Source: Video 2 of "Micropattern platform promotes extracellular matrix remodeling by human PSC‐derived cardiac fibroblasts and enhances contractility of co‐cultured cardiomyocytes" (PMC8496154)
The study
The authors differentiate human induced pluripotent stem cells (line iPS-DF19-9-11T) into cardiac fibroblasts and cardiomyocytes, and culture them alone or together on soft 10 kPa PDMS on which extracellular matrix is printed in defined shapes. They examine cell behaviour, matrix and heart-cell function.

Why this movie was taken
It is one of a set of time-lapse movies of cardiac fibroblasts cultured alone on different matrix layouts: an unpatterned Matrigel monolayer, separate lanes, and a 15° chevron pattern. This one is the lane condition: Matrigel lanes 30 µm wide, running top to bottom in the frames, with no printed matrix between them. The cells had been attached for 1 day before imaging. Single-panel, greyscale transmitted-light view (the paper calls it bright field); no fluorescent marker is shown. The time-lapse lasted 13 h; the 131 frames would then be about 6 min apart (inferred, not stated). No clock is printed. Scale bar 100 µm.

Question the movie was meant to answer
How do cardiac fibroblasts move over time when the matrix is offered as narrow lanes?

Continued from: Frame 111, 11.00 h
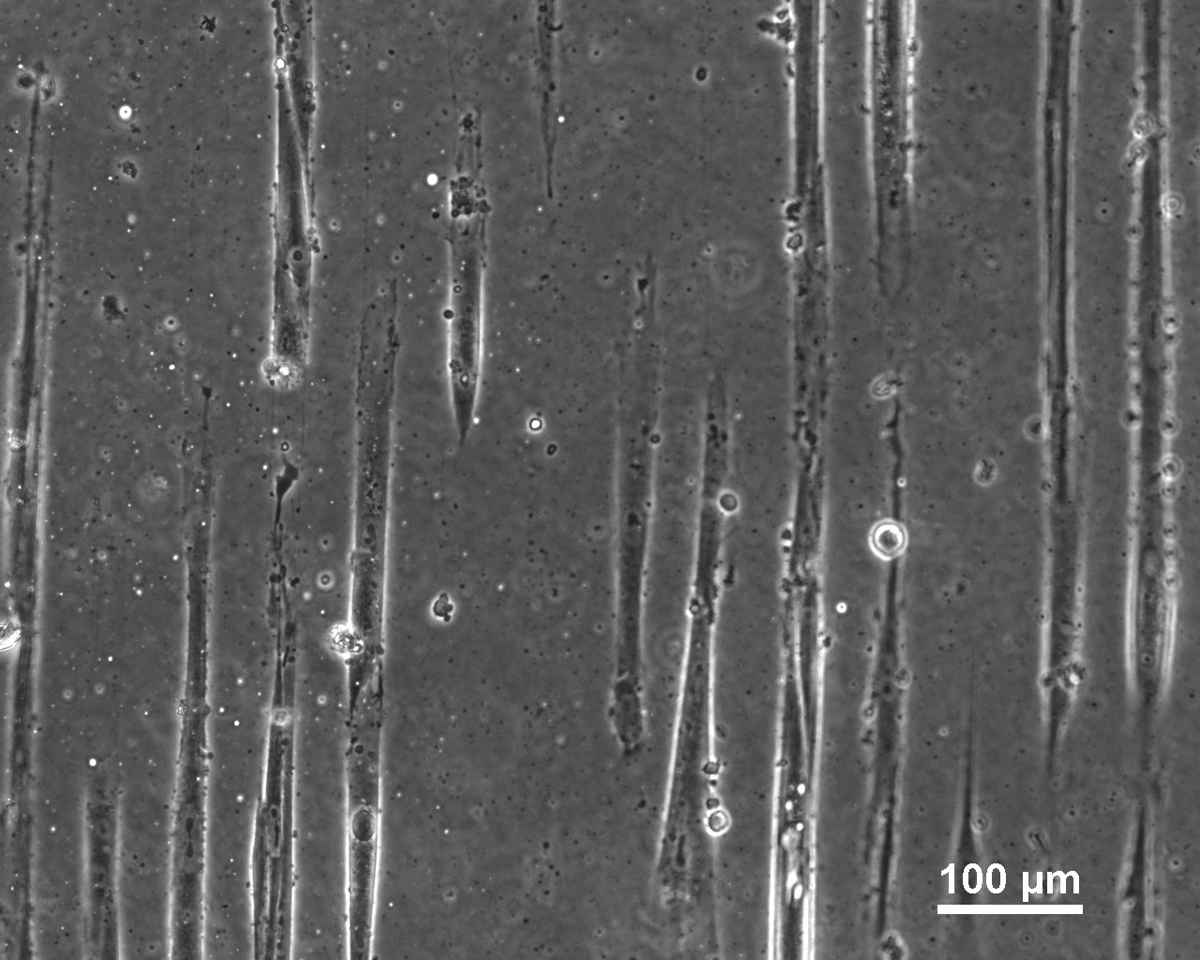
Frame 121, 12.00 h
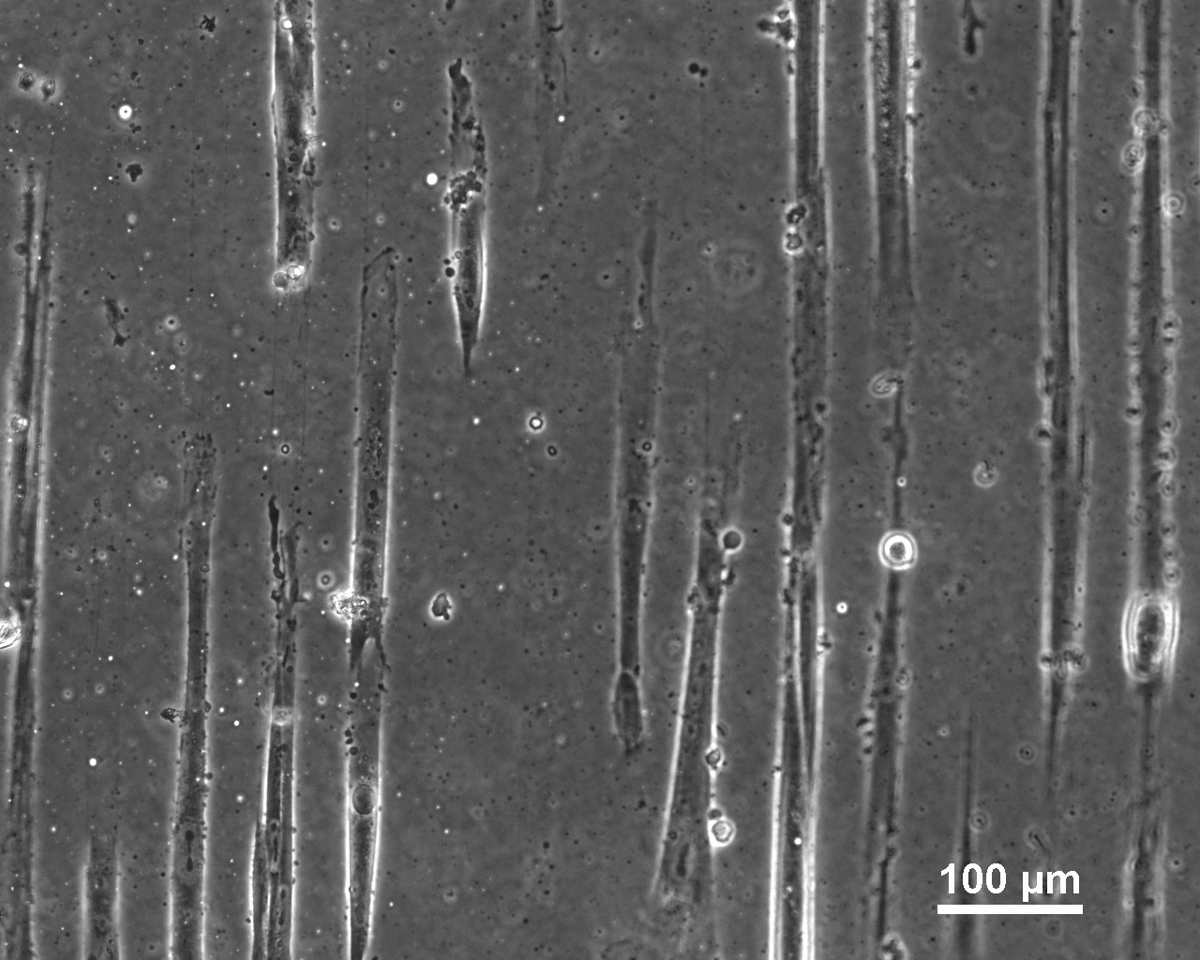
The fibroblasts give the clearest hint yet that a released rear can free the front. Straight after its tail snapped, the pronged cell shoots a narrow process up about 38 µm between 11.0 and 11.3 h, faster than before the release; it peaks near 11.5 h, dips, and ends about 35 µm up. Its tail slides up about 45–50 µm, mostly by 11.5 h.

In the far-right lane, a spindle-shaped cell body on the strip rounds up between 11.0 and 11.2 h: both ends draw inward, the lower by about 35–40 µm, into a bright oval roughly 50 µm long. It persists and looks more elongated by 12.0 h. Rounding from both ends suits mitotic entry as well as loss of adhesion, and no division is seen.

Two lanes left of the pronged cell, the leader's rear climbs another 65 µm while the follower's tip condenses and drops about 20 µm. Their spacing widens to roughly 145 µm, weakening the idea of coordinated following.

The freed tandem cell extends, condenses and extends again, netting about 50 µm with its rear pinned. The leaning cell keeps its taut edge although its upper end withdraws; the far-left tip also retreats about 70 µm.

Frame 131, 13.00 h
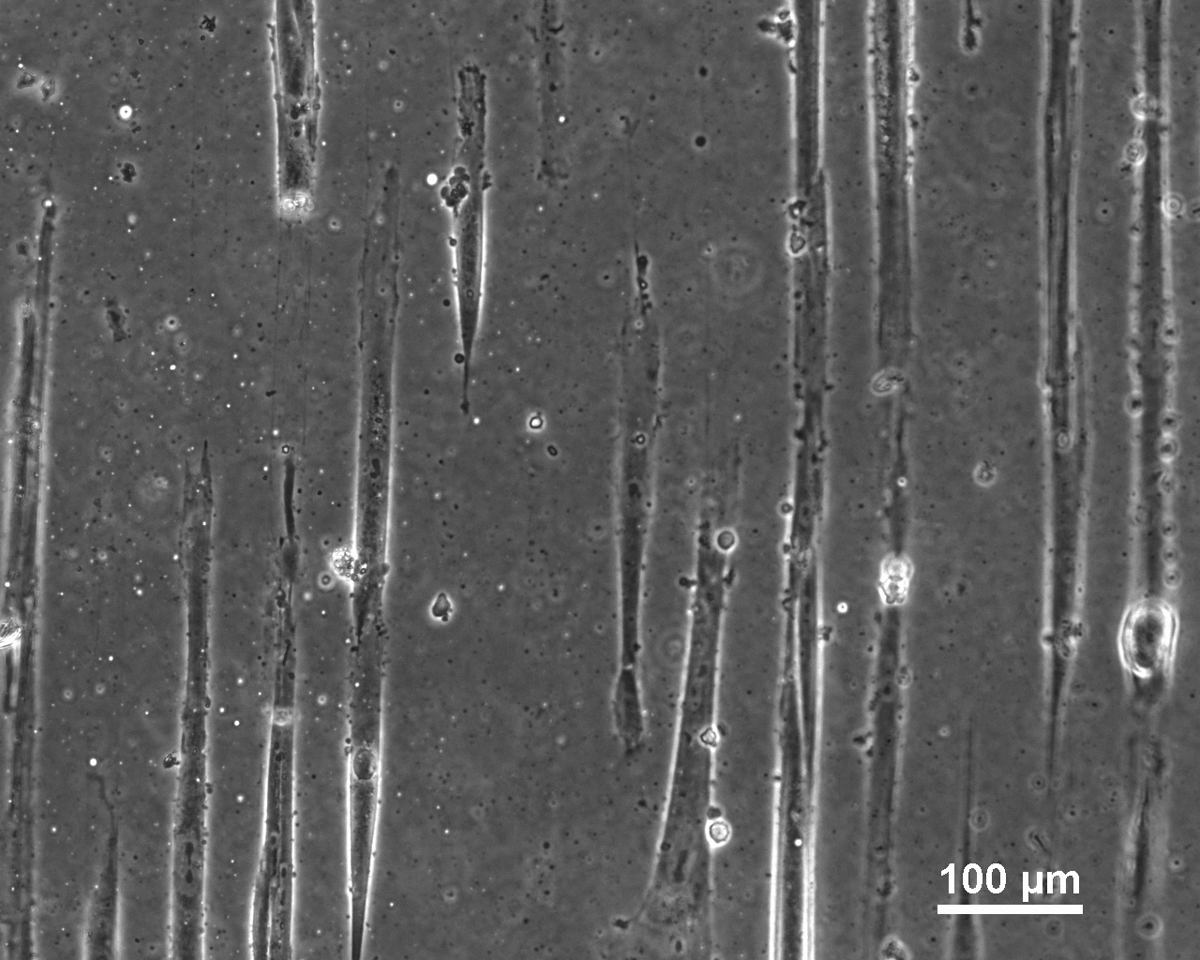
The fibroblasts end the movie still crawling along their lanes, each on its own cycle. The lane left of the pronged cell shows true travel: that cell's front climbs about 55 µm along both borders, debris stuck to it rides up roughly 30 µm, and the follower beneath keeps pace, climbing nearly as far. The pronged cell stalls, and its tail extends about 25–30 µm downward late on, so a rear can probe again.

One lane farther left, the other leader's rear climbs another 50 µm. Its follower's tip condenses until about 12.5 h, then sends up a thin process roughly 40 µm; the gap still widens, so coordinated following is not general. The tandem cell's tip draws back, leaving a fine strand like a retraction fibre, its rear pinned.

The leaning cell stays taut and pushes a short spike sideways from its foot, a rare step off axis. Right of centre, the bright sphere stays round until 12.9 h and within one interval becomes elongated and lobed. Late division or blebbing during death could both explain this; the movie ends too soon to tell.

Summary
Fibroblasts from human iPSCs crawl by protruding, gripping matrix, contracting and releasing the rear. The 30 µm lanes leave them largely one axis for this. From 0 h they are long and polarised, and by 0.5 h some travel. The pronged cell's front climbs roughly 440 µm by 13 h after drift correction, while the short isolated cell's rear moves about 300 µm the opposite way. Cells alternate between gliding and stretch-then-release, probably because actomyosin tension outlasts rear adhesions; abrupt tail releases occur in the rounded-body cell at 1.9–2.0 h, the short isolated cell at 3.5–3.7 h, and the pronged cell at 3.6–3.7, 4.8–4.9, 7.8–7.9 and 10.9–11.0 h. Other ends only probe and withdraw, and the rounded-body cell reverses between 0.9 and 2.7 h. Strips meet, overlap and part repeatedly (3.8–9.7 h). The leaning group, held taut in a V, comes apart at 8.2–8.3 h, and a tandem link gives way at 8.9–9.0 h. One cell body rounds up at 11.0–11.2 h without dividing by the end. Cells are still crawling at 13 h.

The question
Cardiac fibroblasts on narrow lanes move almost entirely along the lane axis, in either direction, intermittently and each on its own cycle. Comparing 0.00, 2.70, 6.40, 9.70 and 13.00 h shows the pronged cell and its left neighbour climbing while the short isolated cell descends. Mean speed for the climbing fronts is about 35 µm/h, if 131 frames span 13 h. Sideways crossing is rare: the leaning cell bends off axis and extends one short spike. The movie answers the descriptive question clearly. It answers only partly why they move so: adhesions, tension and matrix are unlabelled, many borders are unresolved, and this movie alone does not compare lanes with unpatterned matrix.

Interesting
First, fronts repeatedly lead as two prongs along the lane borders with a recessed middle (0.50, 2.70 and 7.20 h). Adhesions may concentrate where ligand ends, as focal adhesion kinase does at pattern borders in other fibroblasts [PMC7017285], or matrix may be denser there. The pattern is clear, the cause uncertain. Label paxillin, actin and printed Matrigel, then vary lane width.

Second, does a tail snap free the front? After the snap at 10.9–11.0 h the pronged cell's front gains about 38 µm in 18 min, and the upper tandem cell travels after its link breaks (9.0–9.7 h). Yet the front had crept about 45 µm with the tail pinned just before (10.3–10.9 h), and at 7.8–7.9 h the tail snapped while the front was retreating. In 1D-lane work reviewed elsewhere, rear events often have little effect on the front [PMC11062138]. Confidence that rear tension restrains protrusion is low. Cut tails by laser, or lower contractility with blebbistatin, and time the front's response.

Third, fine strands remain in vacated lane behind withdrawing cells, visible at 13.00 h between leader and follower. They could be retraction fibres or deposited matrix that later cells follow. I am fairly sure of the strands, unsure of their nature. Stain membrane and fibronectin, then test whether later cells prefer these tracks.

